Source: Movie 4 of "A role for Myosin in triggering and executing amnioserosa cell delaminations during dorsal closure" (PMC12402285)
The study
The authors film living Drosophila embryos to examine how single cells leave the amnioserosa, an extra-embryonic epithelium, during dorsal closure, and what non-muscle Myosin activity does in this process.

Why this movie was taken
It is part of the basic description of the cytoskeleton in delaminating cells without perturbation of Myosin. ECad:mTomato (red) marks cell junctions. Green is most likely utr:GFP, a utrophin-based reporter of actin filaments. This is unsure: if the file number matches the legend number, green is instead aniRBD:GFP, a sensor of active Rho1. Single merged panel. Each frame is a confocal maximum projection of the 3 most apical planes, 1 µm apart, so deeper signal is not included. One frame every 30 s; the printed clock runs from 0 to 17 min. Scale bar 10 µm.

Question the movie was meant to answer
Where is the green reporter in a delaminating cell and its neighbours, and does its distribution change over time as the cell's apical outline changes?

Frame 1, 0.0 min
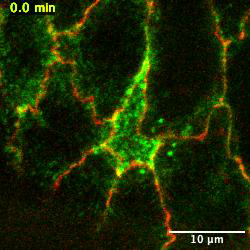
The amnioserosa is a thin sheet of large, flat cells covering the dorsal opening of the embryo. During closure its cells contract apically in pulses, driven by Rho1-activated Myosin pulling on cortical actin, and adherens junctions carry that pull from cell to cell. A minority of cells shrink their apical face to nothing and drop out of the sheet while their neighbours close over the gap. The movie asks where the actin machinery sits as one cell does this with Myosin unperturbed.

The central cell already appears committed: ECad:mTomato outlines an apical face of only about 44 µm², against averages of 220 falling to 106 µm² reported for this tissue during closure (PMC6291457). It is drawn out into a narrow tip at one end and star-cornered at the other, among much larger neighbours. The second reporter is utr:GFP, marking F-actin: it lines every cell junction and shows fine filaments, unlike the diffuse or clustered signal of the Rho1 sensor. Actin fills this face as a granular medial network and is strongest in the tapering tip and at several corners. The neighbours' apical cortex is nearly empty apart from scattered puncta, some close to the shared border, so the enrichment belongs mainly to the leaving cell rather than to a continuous cable around it. Its edges curve inward between anchored corners, consistent with medial tension pulling on the junctions, though neighbours pushing in could look similar. Some neighbour junctions farther away are wavy, suggesting low line tension there.

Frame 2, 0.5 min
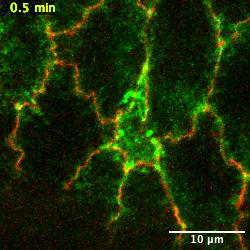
The leaving cell reorganises its apical actin within 30 s rather than simply adding more. The fine granular network that filled its face thins in the wider part, while actin gathers into thick curved strands just below the tapering tip and into patches along the side edge and at the lower corners. Such fast redistribution fits a pulsed, turning-over cortex, with one contractile patch dissolving as another condenses. The apical face is already shrinking, by roughly 15%, mainly because its widest part narrows. One strand seems to overlie or cross the ECad:mTomato line, so it could belong to the cell's edge or to the neighbour beside it.

The neighbour on the opposite flank narrows: its far vertex moves toward the leaving cell, its short junction buckles, and actin rises at that vertex with a faint medial haze. This is probably that neighbour's own contraction pulse, so its cortex is not permanently empty. The bright puncta seen earlier in the neighbours have mostly gone, suggesting they are short-lived or mobile.

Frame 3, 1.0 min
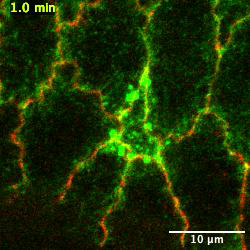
Actin now condenses from a network into discrete clumps, about 1 µm or slightly larger, around the leaving cell's margin. The medial cortex thins to scattered puncta, and the curved strand below the tapering tip has become a compact clump. Several clumps sit on or just outside the ECad:mTomato line, so the enrichment no longer lies only inside this cell. They could be neighbour cortex condensing against the shared border, or rounded folds or blebs of the leaving cell overlapping its neighbours; this projection cannot separate the two.

The apical face loses roughly another sixth of its area, to about 31 µm², as its lower edge advances roughly 1 µm toward the tip. Junctions farther out on that side shift similarly, so wider tissue movement probably contributes. In the opposite-flank neighbour, the vertex signal and medial haze fade within 30 s, supporting the idea of a brief pulse.

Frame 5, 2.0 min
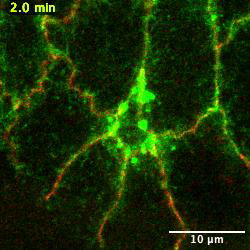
The leaving cell clears its medial actin network and gathers actin at its margin. The granules seen across the wide part of its face thin first, and by 2.0 min the centre is nearly empty, ringed by patches at the corners. A medial surface dipping below the imaged planes could also contribute. The kinked side edge straightens into an actin-rich band by 1.5 min, and the tapering end then fills with actin. Its ECad:mTomato edges stay roughly 1.3 µm apart a little below the tip, so any zippering from the tip is slight so far; the face shrinks slowly, to about 28 µm².

Several neighbour junctions running into this cell also straighten, consistent with rising tension. Some of their far ends move outward, so stretching by surrounding tissue may contribute as much as pull from this cell; one neighbour junction stays jagged.

Some clumps lie clear of the ECad:mTomato line, one about 2 µm inside a neighbour's outline at 1.5 min. They could be neighbour actin foci or overlapping protrusions of the leaving cell.

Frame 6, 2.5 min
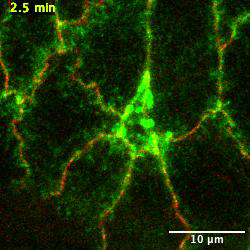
The leaving cell now narrows across its wide part, and its face falls from about 28 to 23 µm². The vertices on one flank move about 1 µm inward while those opposite shift much less, and the lower edge shortens by roughly 0.8 µm; the tip-to-base length changes less. Tissue beyond the moving flank shifts the same way, so neighbour movement probably helps carry that side inward.

The actin clumps remodel again. The wedge projecting from the tapering part flattens along the edge, the one on the side edge broadens, and the isolated clump beyond the lower edge disappears. Their lifetimes differ: the side-edge clump has stayed near the same place since about 0.5 min, whereas the isolated one is gone within 30 s. Both kinds could be actin foci or blebs. A new clump and faint granules inside the face show that medial clearing was partial or temporary.

Tension is not rising uniformly: the neighbour junction leaving the moving flank, nearly straight at 2.0 min, now bends, while the previously jagged one beside it smooths near the cell. Faint actin haze appears in the adjoining lower neighbour, possibly its own contraction pulse.

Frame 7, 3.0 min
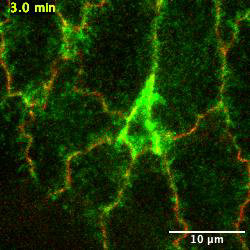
The leaving cell spreads its actin from separate rounded clumps into nearly continuous bands along both long edges. The bands meet in a filled tapering end, while the centre of the face stays comparatively clear. The flank edge, kinked at a neighbour's vertex at 2.5 min, is now almost straight, as expected if it is under tension. That vertex sits about 0.7 µm farther inward, but the tip and the opposite edge of the tapering half shift the same way by a similar amount, so most of this is carriage by the tissue. The face itself shrinks only modestly, to about 21 µm².

The rounded patch on the opposite edge becomes an irregular spur projecting over the neighbour, and the isolated clump near the lower corner fades to haze. This probably reflects cortex reassembly or collapsing blebs.

Neighbour junctions are not uniformly taut: one bends sharply and another farther out zigzags. Actin strengthens in a distant narrow cell whose walls draw closer, probably its own contraction pulse.

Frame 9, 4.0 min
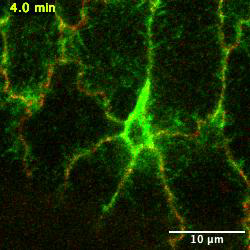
The leaving cell now contracts from both sides at once, losing about 1 µm of width and slightly more of length, so that its open face falls from about 21 to 12–14 µm². Unlike earlier, the outer tissue does not shift inward to match, so local force in or around this cell becomes a better explanation than passive carriage.

Its tapering half fills with a solid bar of actin. ECad:mTomato still marks two edges about 1 µm apart at the base of this bar, though not nearer the tip, so the half is narrowing toward closure rather than sealed. Faint medial granules reappear at 3.5 min, then clear, leaving a small oval centre. The lower edge gains actin, completing a ring. On the side flank, that band sits slightly inside the neighbours' junction ends before they meet it at 4.0 min; cortex may pull first and junctions follow. The spur over the neighbour vanishes, as expected for a transient protrusion or focus.

The lower neighbour junctions straighten, but two others kink, so tension remains uneven. The distant narrow cell's actin fades, supporting a brief pulse.

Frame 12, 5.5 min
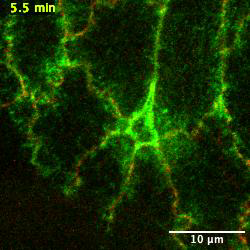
The leaving cell pauses in narrowing and loosens its dense cortical bar, while actin gathers in the neighbours around it. The bar in the tapering half is still thick at 4.5 min. By 5.0 min it thins and starts to separate, and by 5.5 min two edges flank a gap of about half a micrometre. Tightly apposed, actin-rich cortex can therefore reopen. The base advances about 0.5 µm toward the tip after 4.5 min, partly with the surrounding tissue, and the open face stays at about 10–12 µm². Its marginal ring persists but slimmer, consistent with a contraction pulse subsiding.

Diffuse actin and puncta rise in adjoining neighbours, mostly within a few µm of the shared border, so neighbour cortex probably now contributes. Basal protrusions of the leaving cell are unlikely to explain this in apical planes, but overlapping apical folds remain possible. One neighbour junction straightens toward the cell while that on the opposite flank bows, so tension is still uneven.

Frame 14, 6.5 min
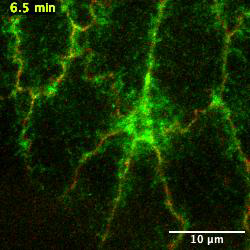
The leaving cell rearranges its actin again, replacing its slim marginal ring with a coarse network. The gap in the tapering half closes again by 6.0 min while the centre stays open; by 6.5 min the centre has largely filled with clumps and only the tip and a thick arched base stand out. The reopening at 5.5 min was therefore brief. ECad:mTomato, though faint, still shows the two side edges more than 2 µm apart at 6.5 min, so the filled centre is probably medial cortex reassembling rather than opposing edges meeting. This could be the start of another contraction pulse, but the amount of bright actin does not rise and the base narrows only slightly. Tip and base shift together by about 1 µm, so much of this movement is carriage by tissue.

The neighbours take turns: haze in the lower flank neighbour fades while a meshwork develops within 2–3 µm of the leaving cell in the neighbour above it. This supports neighbour cortex contributing, though overlapping folds remain possible. Two lower junctions straighten toward the cell, while those on both flanks kink, one sharply, so pull is still directional rather than uniform.

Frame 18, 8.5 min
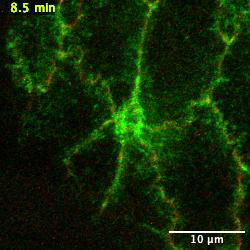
The leaving cell reorganises its cortex from network to ring and back without clearly getting smaller. The clumps filling its centre at 6.5 min clear within 30 s, leaving a thick ring of actin around a small opening. The ring persists through 8.0 min, then granules and strands refill the face by 8.5 min, consistent with a medial pulse returning. The filled centre at 6.5 min was therefore reversible and did not mark final closure. The face stays a compact polygon roughly 4 µm across, while the former tapering half remains an actin-rich bar, so closure there now looks more durable.

The upper flank neighbour's meshwork fades by 8.0 min; at 8.5 min the neighbour below that junction shows fine streaks running toward the leaving cell. They could be cortical actin bundles aligned by tension, but the whole tissue jumps by about 1 µm in that last 30 s, so motion during the scan could produce or exaggerate them. The junction between these two neighbours loses its sharp kinks, and one on the opposite side also straightens, suggesting pull. Others bow or stay wavy, so tension remains uneven.

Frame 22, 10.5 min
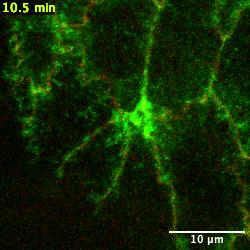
The leaving cell drives a new round of condensation. The medial granules of 8.5 min coarsen and merge by 9.5 min, then resolve into thick clumps, leaving by 10.5 min a very bright, compact body about 3 µm across around an opening under 1 µm. Its brightness is regained rather than unprecedented, since the clumps and bar of 2.0–4.5 min were at least as bright. This is consistent with medial and marginal cortex being drawn together as the apical face constricts. Earlier fillings reversed, so I would not call this closure yet.

On one flank, a dimmer meshwork spreads past the junction ends beneath the bright body. This is probably neighbour cortex pulling or filling in, though part could be the leaving cell's own remaining apex.

The bowed junction on that flank and the wavy lower one become straighter overall, suggesting inward pull, although the latter kinks at 10.0 min before straightening. The opposite-flank junction stays irregular. The streaks I considered tension-aligned bundles vanish within 30 s, making that reading weaker.

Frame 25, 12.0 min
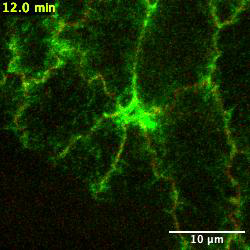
The leaving cell closes most of what remained of its apical opening, drawing its neighbours' junctions toward a rosette-like meeting point. The opening persists within a dense ring of actin at 11.0 min, flattens by 11.5 min and is a barely resolvable slit at 12.0 min. A separate actin clump, at the end away from the tip, joins this body, which shortens by about 1 µm between tip and base but spreads sideways along the junctions. Constriction is therefore uneven, and dense cortex could hide a small remaining apex.

The dim flank meshwork shrinks by 11.5 min to a narrower actin-rich band leading into the body, consistent with cortex condensing there, although loss of neighbour actin would look similar.

Closure does not leave the surroundings uniformly taut. The upper-flank and lower junctions look straighter at 11.0 min, then kink by 12.0 min, and the opposite-flank junction remains stepped. Pull probably comes in brief pulses, with slack returning between them. Much of the sideways displacement is shared with surrounding vertices, so it is tissue movement.

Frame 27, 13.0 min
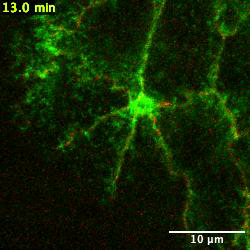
The leaving cell pulls its spread-out cortex into one compact body, and the neighbours' junctions now radiate from it like spokes. A small opening is visible at 12.5 min, so the slit at 12.0 min was not final closure; by 13.0 min granular actin almost fills it. The body narrows from about 6–7 µm, including its side lobes, to 3–4 µm. The lower-flank lobe thins to a strand along its junction and then disappears, through retraction or local disassembly. ECad:mTomato stands out on two junction stubs beside the body, perhaps as actin clears or junction material gathers there.

The lower-flank junction loses its small kinks near the cell, and the lower-left one becomes a smooth arc, consistent with inward pull. The upper-left junction stays stepped and the tip junction bends slightly near the body, so tension remains uneven. Diffuse actin in the distant upper-left cells, with blurred junctions, could mark their own pulse or tilting out of the imaged planes.

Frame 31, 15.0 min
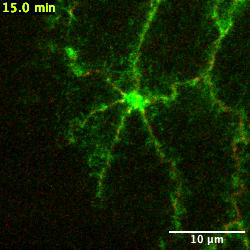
The leaving cell appears to close the last visible opening in its apical face, finishing the constriction into a near point-like junction hub. A pinhole still shows within the ring of actin at 13.5 and 14.0 min, so 13.0 min was another incomplete closure. Only a faint dip remains at 14.5 min; by 15.0 min the body is solid and has shrunk to roughly 3 by 2 µm. Its dense cortex could still hide a tiny apex, and these planes cannot show whether the cell body has left the sheet.

The neighbours' junctions now converge on this hub. The upper-left one loses its step beside the body by 13.5 min, and the lower-flank one straightens, consistent with inward pull. The opposite-flank junction instead folds into a sharp step by 15.0 min, so slack persists. Actin meshwork beside the lower-left junction rises by 14.5 min and is still visible at 15.0 min, possibly a neighbour's pulse.

The distant upper-left cells condense their diffuse actin into a few clumps by 14.0 min. From 14.5 min ECad:mTomato fades there too, so the later loss of signal is probably tissue leaving the imaged planes rather than the end of a contraction pulse.

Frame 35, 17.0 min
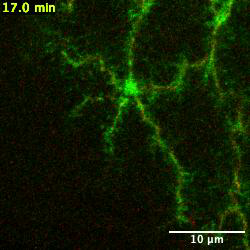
The leaving cell keeps its apex shut for this whole interval, so unlike the earlier fillings this closure lasts at least about 2 min. The hub stays solid and very bright until 16.5 min and is about 2 µm across at 17.0 min. It looks dimmer then, but the surrounding junctions dim by a similar fraction in the same 30 s, so a shift of the imaged planes explains this as well as actin disassembly or the cell sinking. Whether the cell body has left the sheet remains unseen.

The neighbours do not stay drawn tight around the hub. The tip junction meets it straight at 17.0 min, but the upper-left junction kinks again, the lower one buckles, and the opposite-flank one keeps its step, with actin haze gathering there. Pull is therefore probably easing or uneven. The lower-left junction fades near the hub, possibly by tilting out of the imaged planes. The hub's shift of nearly 2 µm is shared with surrounding vertices, so it is mostly tissue movement.

The distant upper-left clumps disappear along with the ECad:mTomato signal there, so they have probably left the imaged planes, and their fate is unknown.

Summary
The amnioserosa loses single cells without opening a gap: the leaving cell contracts its apical cortex, adherens junctions carry the pull, and neighbours meet over it. Here the leaving cell begins about 15 µm long and 44 µm² in area, its face filled with a granular actin network. From 1.0 to 2.5 min this network condenses into marginal clumps. By 4.0 min a ring borders a small opening and actin fills the tapering half as a dense bar. The open face loses about three quarters of its area by 4.5 min, reaching about 10 µm². By 5.5 min the bar has loosened and partly reopened. From 4.5 to 8.5 min shrinkage slows sharply while the cortex alternates between ring and network. Condensation resumes by 10.5 min, leaving a slit at 12.0 min and a pinhole at 13.5–14.0 min. From 15.0 min no opening is visible, and a hub about 2 µm across, where six neighbour junctions meet as a rosette, remains at 17.0 min. Neighbours show brief actin pulses. Myosin was not imaged, and the cell body's exit was not seen.

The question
The movie answers this partly. The reporter is utr:GFP, so the signal is F-actin: it lines all junctions, unlike the Rho1 sensor in the paper's other movies. Actin is strongest in or at the edge of the leaving cell throughout, and its distribution clearly changes: medial network (0.0 min), marginal clumps (2.5 min), ring and tapering bar (4.0 min), dense body with lateral extensions (12.0 min), compact hub (17.0 min). Medial signal returns at 6.5 and 8.5 min, so the sequence is not one-way. Neighbours carry weaker, transient haze, puncta or meshwork, often near the shared border (5.5, 6.5 and 8.5 min); no separate, lasting neighbour cable is resolved. Clipped signal and a shallow projection prevent firm assignment of border signal. Part of the late brightness may be crowding of existing cortex, and it does not exceed that of the early clumps and bar.

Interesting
First, rounded clumps about 1 µm or slightly larger appear around the leaving cell at 0.5–2.5 min, some overlapping neighbours. Some vanish within 30 s, while one on the side edge lasts about 3 min before merging into a band. They could be blebs, folded apical membrane or neighbour actin foci. Their presence is clear, but their nature is not. Membrane labelling and reporter expression in the leaving cell alone, with finer optical sections, would separate these.

Second, the leaving cell slows from about 4.5 to 8.5 min while its cortex cycles, then resumes shrinking. The two medial returns are 2 min apart, within the 1.5–6 min pulse periods reported for this tissue (PMC4656187). Closure may need stronger pulses, or a ratchet that holds each gain; ring phases could also reflect stretch, which moves actomyosin from the medial cortex to junctions (PMC6291457). I am moderately confident of the slowing, not the cause. Tracking area, Myosin and Rho1 together in many cells, then locally inhibiting Rho1, would test this.

Third, several neighbour junctions stay kinked or buckle again even at 12.0 and 17.0 min. Pull may be brief and directional, tissue compression may create slack, or junction may not yet be removed by endocytosis as cells shrink. In other work ruffled amnioserosa junctions recoil more slowly when cut, so they carry less tension (PMC6291457). The shapes here are clear, but tension is inferred; laser cuts of straight and kinked junctions would measure it.

